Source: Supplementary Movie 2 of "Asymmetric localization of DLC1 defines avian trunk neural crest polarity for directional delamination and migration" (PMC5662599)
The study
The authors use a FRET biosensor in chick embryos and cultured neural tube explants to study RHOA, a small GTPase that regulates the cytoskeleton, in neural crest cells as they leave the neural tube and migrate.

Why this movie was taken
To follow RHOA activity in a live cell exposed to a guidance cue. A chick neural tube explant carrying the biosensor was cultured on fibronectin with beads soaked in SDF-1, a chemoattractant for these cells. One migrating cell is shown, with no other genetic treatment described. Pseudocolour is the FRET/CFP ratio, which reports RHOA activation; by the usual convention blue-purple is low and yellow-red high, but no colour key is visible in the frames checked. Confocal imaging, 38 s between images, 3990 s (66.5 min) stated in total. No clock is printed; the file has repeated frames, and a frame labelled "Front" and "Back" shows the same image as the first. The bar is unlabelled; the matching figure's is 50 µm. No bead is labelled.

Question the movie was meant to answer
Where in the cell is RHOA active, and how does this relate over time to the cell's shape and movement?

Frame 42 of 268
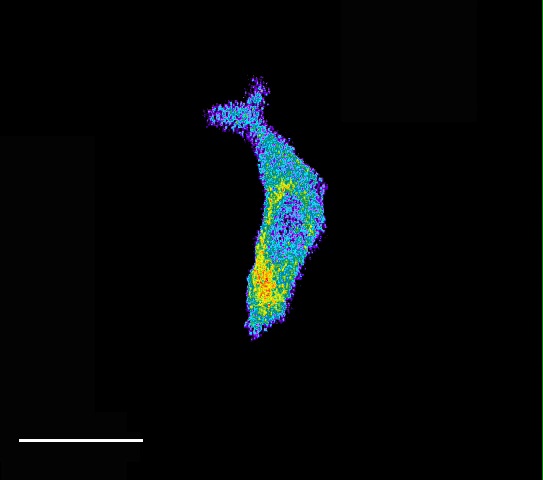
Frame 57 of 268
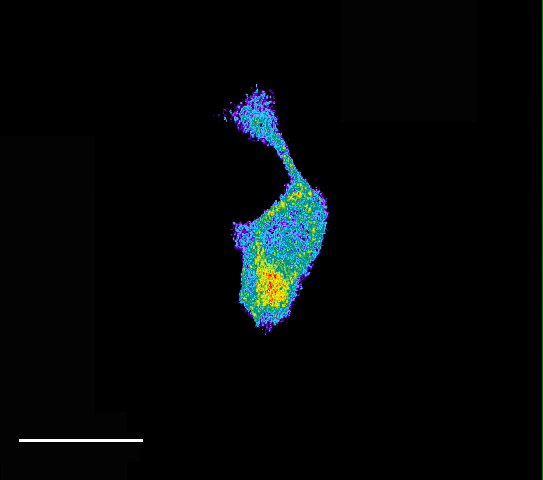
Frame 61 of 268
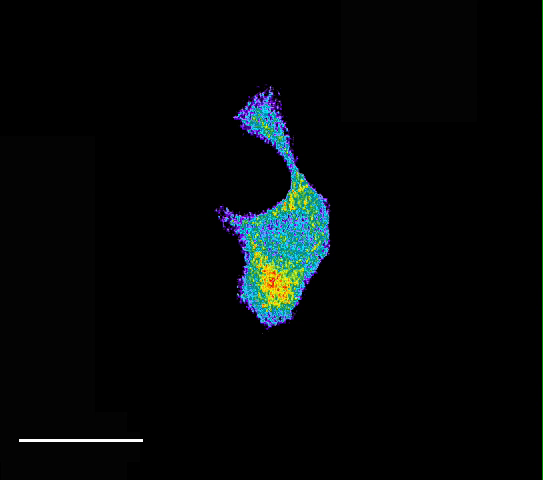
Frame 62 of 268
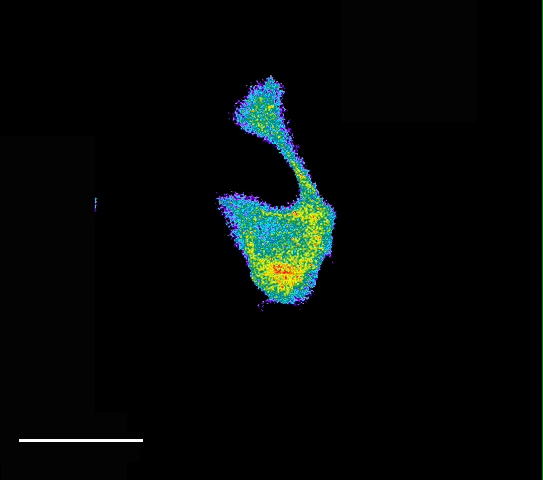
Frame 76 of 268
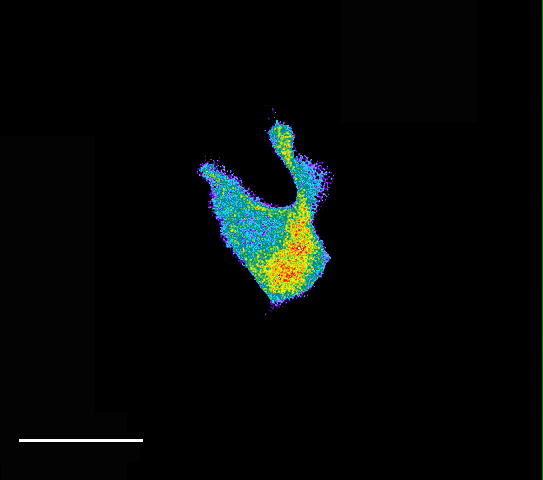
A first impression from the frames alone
RHOA activity on the opposite flank may begin before the lasting side protrusion, not after it. Seen: RHOA activity has a strong pole behind the probable nucleus and a weaker one ahead of it. Until about frame 50 they are joined mainly along the flank that later protrudes. At frame 53 a thin raised streak already lies along the other flank, where the lobe of frame 50 has just withdrawn. The lasting point on the first flank is visible by frame 56, and the strong opposite-flank band by 62 to 67. Inference: the turn may be a switch in which flank joins two persistent poles, seeded when the lobe on the losing side was retracted. This challenges my summary's order, in which the opposite flank rose only after the side protrusion. The jump at frame 62 cannot explain a streak at 53, although the streak is weak and noisy.

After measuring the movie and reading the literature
Opposite-side RHOA streak is real; priority unproven
In this one turning cell a faint stripe of RHOA signal does appear on the far side, but the near side had already begun to push out one or two images earlier, and whether the stripe came before the part of that push which lasted cannot be settled from this movie.

This concerns one cell and one turn. The tests that would decide it (raw donor and FRET channels, many turns, local RHOA activation) cannot be run from this file, so cause is untested.

The first reader saw a faint streak on the flank opposite the coming protrusion at frame 53 and proposed that RHOA rises there first, seeded by withdrawal of a side lobe. I decoded the ratio with the colour key and compared strips on both flanks.

The streak is present: the right strip rises from 1.05 (frames 44-50) to 1.11 (52-55), is raised at frame 53 in 5 of 5 strip variants, and exceeds 38 of 38 earlier windows. A sector measure is less impressed: 4 of 38 windows are as large. Equal rises occur without turning in 4 of 38 windows on one flank of Movie 1, and in 0 of 138 in Movie 3. The streak appears as the right lobe shrinks, while the left band falls.

The order is not shown. Left advance is already clear at frame 50 (lower rows) and 51-52 (upper rows); the streak crosses threshold at 52-53. The upper bump keeps its place and becomes the point seen at 55, so the left flank had begun first. Yet the bump partly withdraws at 53 and advances again at 54-55. If only this second advance counts as lasting, the streak leads by one or two images. At 38 s per image and one event, neither reading can be established.

The streak's link to the later strong band is also unsafe. Most of it fades at 56-61, though the tallest strip stays raised, and the strong band (1.19) appears at the 61-62 break, where cell overlap drops to 0.70 and the whole-cell ratio jumps by 0.073. A right rim also exists at frames 2-12, as high in 4 of 5 strip variants, but not by sectors.

I favour, at about even odds, signal-rich cytoplasm shifting around a low-ratio nucleus that moves left, perhaps with a brief retraction-linked rise. My geometric correlations were weak.

The paper already says re-localization was synchronized with new protrusions and marks the opposite flank at 2660 s; Fig. 4 and the movie descriptions add no flank timing. RHOA with retraction is known elsewhere, and plexin-driven local retraction followed by distal protrusion has been shown causally. What remains new is one cell's flank timing.

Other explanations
1. Brief local RHOA rise tied to right-lobe retraction, about 0.27. For: coincides with lobe withdrawal; strongest within four images. Against: about 18-20 px inside the edge; a similar rise occurs in Movie 1 without a turn (4 of 38 windows, one flank); 1 event.
2. RHOA on the opposite flank precedes and seeds the lasting protrusion, about 0.12 (raised after the onset test). For: the left bump dips at 53, when the strip is raised, and the larger advance follows at 54-55. Against: left advance at 50-52 came first and keeps its place; earlier rim without a turn; strong band only across a break.
3. Noise, compression or colour decoding, about 0.11. For: small amplitude, sectors not exceptional. Against: 5 of 5 strip variants raised at 53; coherent in maps.

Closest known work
Nearest: PMC5662599 (opened), the same cell: RHOA re-localizes to the prospective rear in synchrony with new protrusion. Left as new: only a flank-by-flank timing in 1 cell.
PMC8942371 (opened): RhoA-GTP precedes retractions in HT1080 cells; no whole-cell turn.
PMC4766498 (opened): RhoA stays on during induced edge retraction in REF52 fibroblasts.
PMC5482063 (opened): local optoPlexin activation causes local retraction then distal protrusion in osteoblast-like cells; causal, not spontaneous.
PMC2603592 (opened): RhoA polarity opposite to migration in HeLa cells.
PMC10724141 (abstract only): Rho activation during retraction after Rac-coupled protrusion.

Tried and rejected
Profile peaks through the nucleus were noisy. My first draft claimed the left side simply came first; matched thresholds show a dip at 53, so this was narrowed. My first Movie 1 null used a different measure; redone with strips it gave 4 of 38 on one flank. A simple nuclear-position rule was weak. Movie 3's step at 53-54 (overlap 0.715 against 0.929; hot pole +0.068) is a similar break, so timing across it was not used.

